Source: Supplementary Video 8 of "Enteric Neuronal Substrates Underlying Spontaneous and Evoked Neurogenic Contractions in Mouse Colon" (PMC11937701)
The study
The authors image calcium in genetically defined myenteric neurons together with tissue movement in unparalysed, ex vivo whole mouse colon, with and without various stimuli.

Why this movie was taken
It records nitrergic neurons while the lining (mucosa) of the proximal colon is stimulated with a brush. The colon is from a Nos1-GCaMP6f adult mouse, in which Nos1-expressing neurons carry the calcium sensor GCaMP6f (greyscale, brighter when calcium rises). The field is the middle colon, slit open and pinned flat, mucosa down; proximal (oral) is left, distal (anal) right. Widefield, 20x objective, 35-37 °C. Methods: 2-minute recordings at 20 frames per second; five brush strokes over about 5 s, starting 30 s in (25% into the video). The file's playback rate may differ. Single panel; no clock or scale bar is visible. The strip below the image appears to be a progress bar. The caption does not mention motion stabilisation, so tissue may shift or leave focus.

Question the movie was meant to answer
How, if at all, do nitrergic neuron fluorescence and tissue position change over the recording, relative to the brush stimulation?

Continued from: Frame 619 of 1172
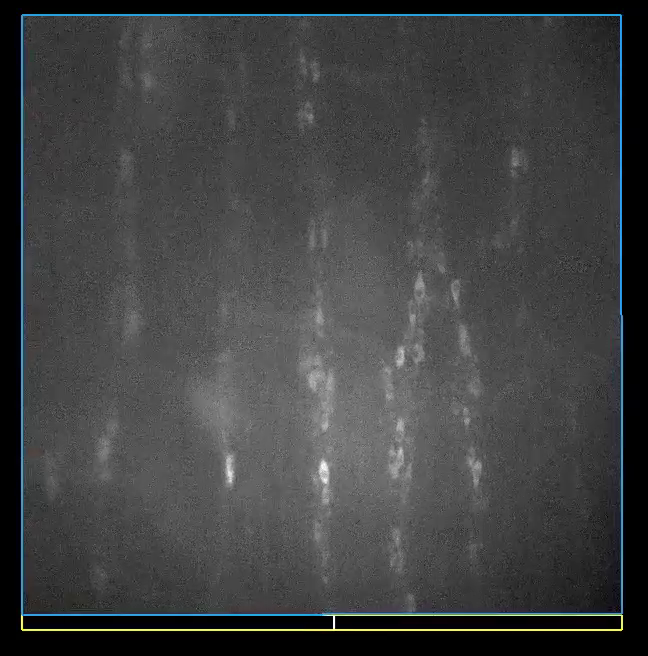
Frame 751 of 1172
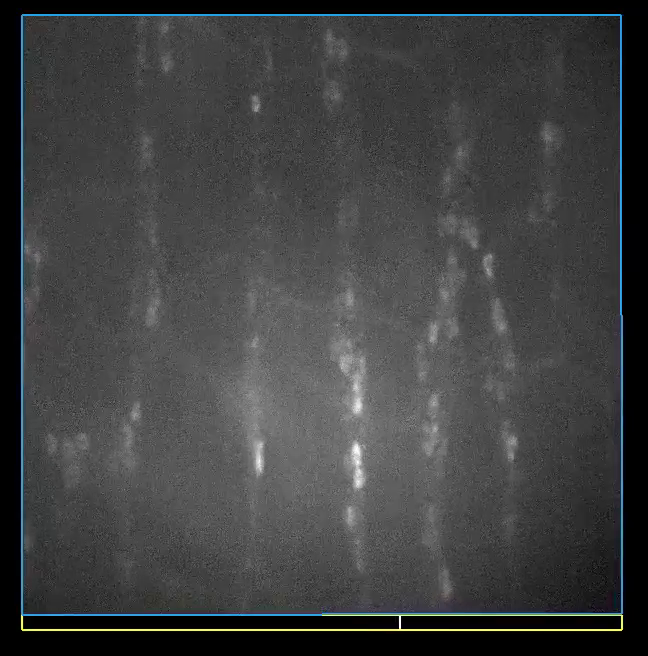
The mid-colon finishes most of its anal recoil and settles, about 28-42 s after nominal brushing ended. Most ganglia move about 5% of the field anally, mainly over the first 7 s, then nearly stop by about 75 s; perhaps four-fifths of the oral haul is now undone. This decelerating return fits passive recoil. The most oral row lags, so the axial span widens by nearly 3%, probably slight local lengthening. Ganglia also swing around the circumference, ending more displaced anally than orally.

Nitrergic activity now builds within one ganglion. In the row oral to the fork, one soma flares briefly near 70 s beside an unchanged partner. From about 72 s, a group farther along that row brightens progressively, joined by the neighbour of the persistently bright soma. The fork's somata blur without brightening, so focus is an unlikely cause; shared synaptic input is possible. A distant soma two rows oral to the fork also brightens at the end, but no network-wide volley appears.

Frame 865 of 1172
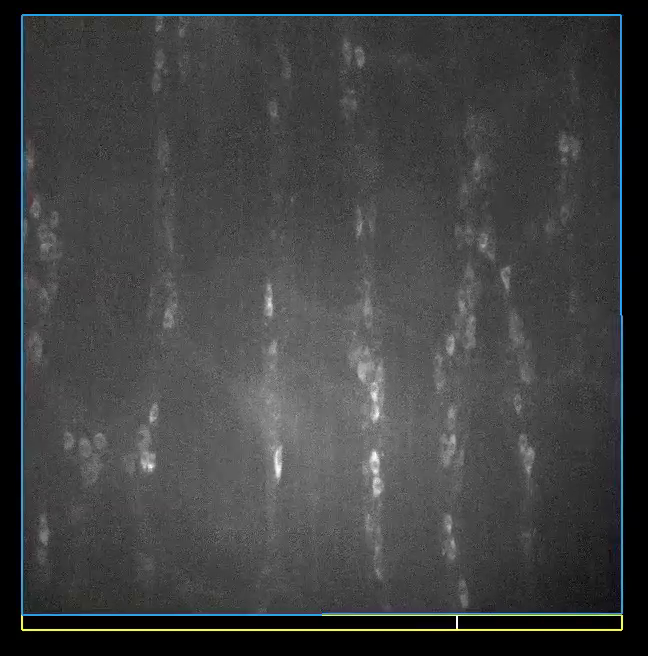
The mid-colon creeps almost back to where the oral pull began, about 42–54 s after nominal brushing ended. The plexus moves another 3% of the field anally in small steps, so roughly nine-tenths of the haul is undone. Axial span holds, favouring slow passive recoil. Early on, oral ganglia also swing around the circumference and back more than anal ones do, so uneven circumferential pull still shears the tissue.

The ganglionic activity that built up earlier breaks apart, weakening the case for sustained shared input. In the row oral to the fork, one soma of the bright pair fades by about 81 s and partly recovers within 2 s, while its partner stays high; of two touching somata farther along, one peaks near 79 s, fades, then recovers by 87 s as the other stays raised. Two rows oral to the fork, the distant soma dips near 80 s, recovers and dims again at the end, a different one brightens from about 82 s, dips and brightens again, and the elongated neuron remains bright. A soma one row farther oral flares at the end. Focus also sharpens, but these opposite, repeated changes favour asynchronous spontaneous firing.

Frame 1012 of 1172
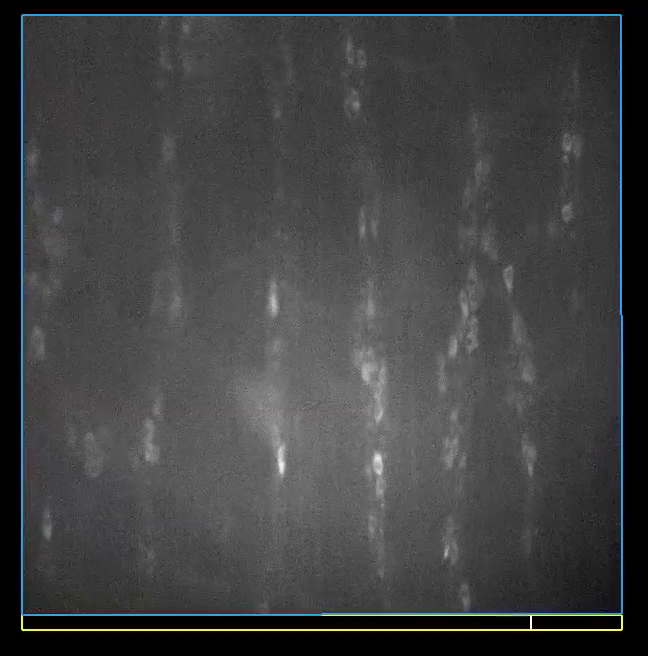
The mid-colon has essentially stopped recoiling, about 54–69 s after nominal brushing ended. The plexus wavers by about 1% of the field along the gut and ends only slightly farther anal, with row spacing unchanged, so the oral pull has probably dissipated. Circumferential swings grow again: the fork ganglia swing by up to about 7% of the field and return, the rows oral to the fork by up to about 5%. This resembles the rhythmic pre-brush shear and suggests a return to spontaneous motility, without clear local contraction.

The Nos1 neurons remain individually active. In the row oral to the fork, one of two adjacent somata fades from about 94 s while its partner stays bright. In the next oral row, the elongated neuron remains high throughout, but a soma farther along dims by 96 s and brightens again by about 104 s, even as its outline blurs. This probably reports renewed firing. Two neurons in the most anal row also become active at around 95 s. The oral cluster also dims, but lost rims make defocus likely there. No collective volley recurs as movement settles.

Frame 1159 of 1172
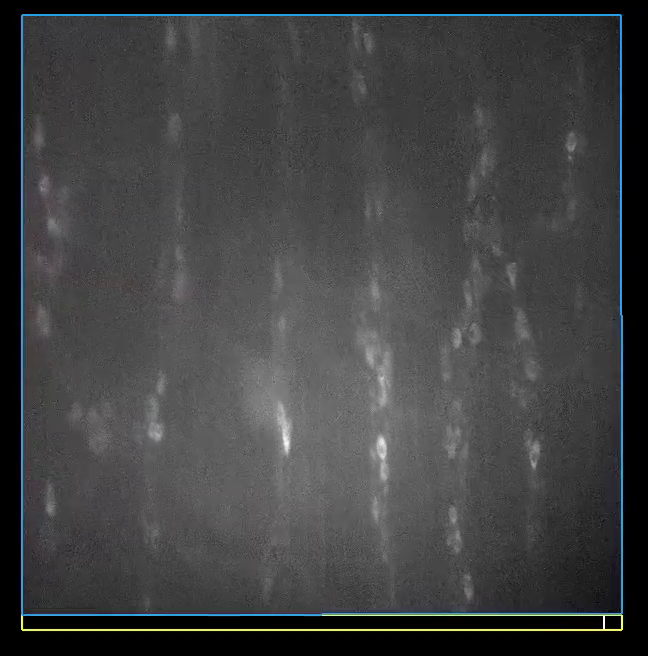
The mid-colon ends the recording near its pre-pull axial position but still moving, so spontaneous motor activity outlasts the evoked-looking pull. Axially the plexus wavers by only about 1% of the field. Around the circumference it drifts gently until about 114 s; then the fork ganglia swing about 7% and nearly return by 119 s, while oral ganglia keep drifting the same way, ending roughly 4% displaced. Spacing between rows and along them holds, so this is again shear from uneven pull rather than clear local contraction.

The Nos1 neurons still fire separately. In the row oral to the fork, the dimmer partner of the persistently bright soma brightens near 106 s and declines again. One row farther oral, the soma that had brightened by 104 s fades by about 114 s, while another farther along stays bright and its touching neighbour brightens twice, near 109 and 119 s. A second-row soma also brightens from about 116 s. No collective calcium rise accompanies the late swing, which therefore does not resemble the early brush response.

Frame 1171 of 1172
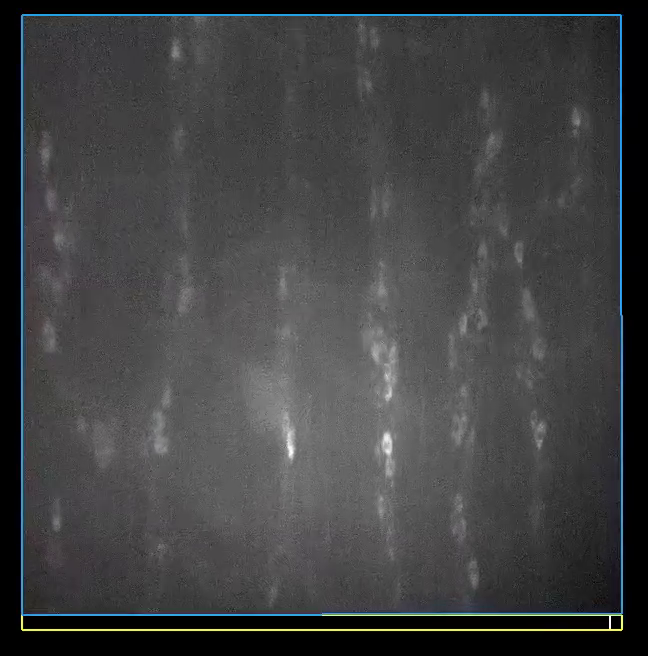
The mid-colon ends the recording in spontaneous shear, not contraction. In about the last 0.8 s, the anal ganglia slide about 3-4% of the field around the circumference while the oral ganglia move about 2-3% the opposite way. The row oral to the fork barely shifts between them. All rows also drift about 1% anally, keeping their axial spacing, so uneven outside pull remains the likeliest cause.

The Nos1 neurons still act separately. The touching neighbour of the persistently bright soma two rows oral to the fork fades again while that soma stays bright, and the second-row soma that had brightened dims as another in its row brightens. Sharper rims in the row oral to the fork probably reflect focus.

Across the movie, the only network-wide nitrergic rise came just after brush onset. It was selective among neighbours, so focus explains little of it, and the rhythmic swings paused while it lasted. The large oral pull followed once it had waned. This fits a descending inhibitory reflex followed by a neurogenic contraction, but one recording cannot establish that fading inhibition caused the pull; a similar haul after distal brushing of the same field came without the early rise.

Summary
Nos1 neurons sit in circumferential rows of myenteric ganglia. Many, from other work, relax muscle through nitric oxide or relay signals anally. Before the brush (0–30 s), they fired separately while the tissue swung around the circumference every 4–5 s; the axial span shortened about 7–8% by 15 s and largely recovered by 29 s. At about 30.5–31.4 s, somata in nearly every row brightened in two close steps, probably driven by descending pathways; about seven in ten followed somata rose at least 1.5-fold. The circumferential swings nearly stopped from about 31 to 35.5 s and resumed as the response decayed. It had largely gone by 39.7 s. From about 39 s, the mid-colon was hauled orally by more than a third of the field, peaking near 45 s, and stretched axially by 6–7% relative to the brush period. This is most likely an evoked neurogenic contraction pulling the segment from further oral. A subset of neurons, mainly in the fork, switched on during the haul. Slow anal recoil followed, about half complete by 57 s, two-thirds by 63 s and nine-tenths by 89 s, with asynchronous firing and returning circumferential swings.

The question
Nitrergic fluorescence rose network-wide once, within about 1 s of nominal brush onset (frames 295–309), stayed raised but uneven during brushing (325–343), and waned by frame 388. The plexus almost stopped swinging and only crept anally during the response; its large oral displacement began about 9 s after onset (382–445) and reversed over the following minute. Neighbouring somata that never changed show that refocusing adds little to the rise. When the distal mucosa was brushed instead, the same field showed no early rise but a similar oral haul 5–6 s after nominal onset. The early response is therefore tied to proximal stimulation and fits a descending inhibitory reflex, whereas the haul does not depend on it. The brush itself is not visible and this is one trial, so causation remains unproven.

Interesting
Rhythmic swings pause while the nitrergic response lasts. They fell to a quarter, then a tenth, of baseline speed and returned as calcium decayed; no such slowing followed the distal brush. Nitric oxide restrains phasic colonic contractions in other work (PMC6416298). Confidence is high for the pause, moderate for the cause, since quiet spells also occur during recoil; nitric oxide synthase blockade would test it.

Some neurons join during the contraction rather than the brush response alone. Fork neurons brightened during the oral haul beside unchanged somata, and a few had fallen during the brush. Other work describes nitrergic neurons that start, and others that stop, at motor-complex onset, probably interneurons and inhibitory motor neurons (PMC4639702). Stretch could contribute. Confidence is moderate; tracing and controlled stretch would separate these.

Some neurons stay active when neighbours fall quiet. An elongated soma two rows oral to the fork, and one in the next row, are often bright from first frame to last. They could be tonically firing inhibitory motor neurons, or simply express more sensor. Confidence is moderate; electrophysiology and a calcium-independent reference would test this.

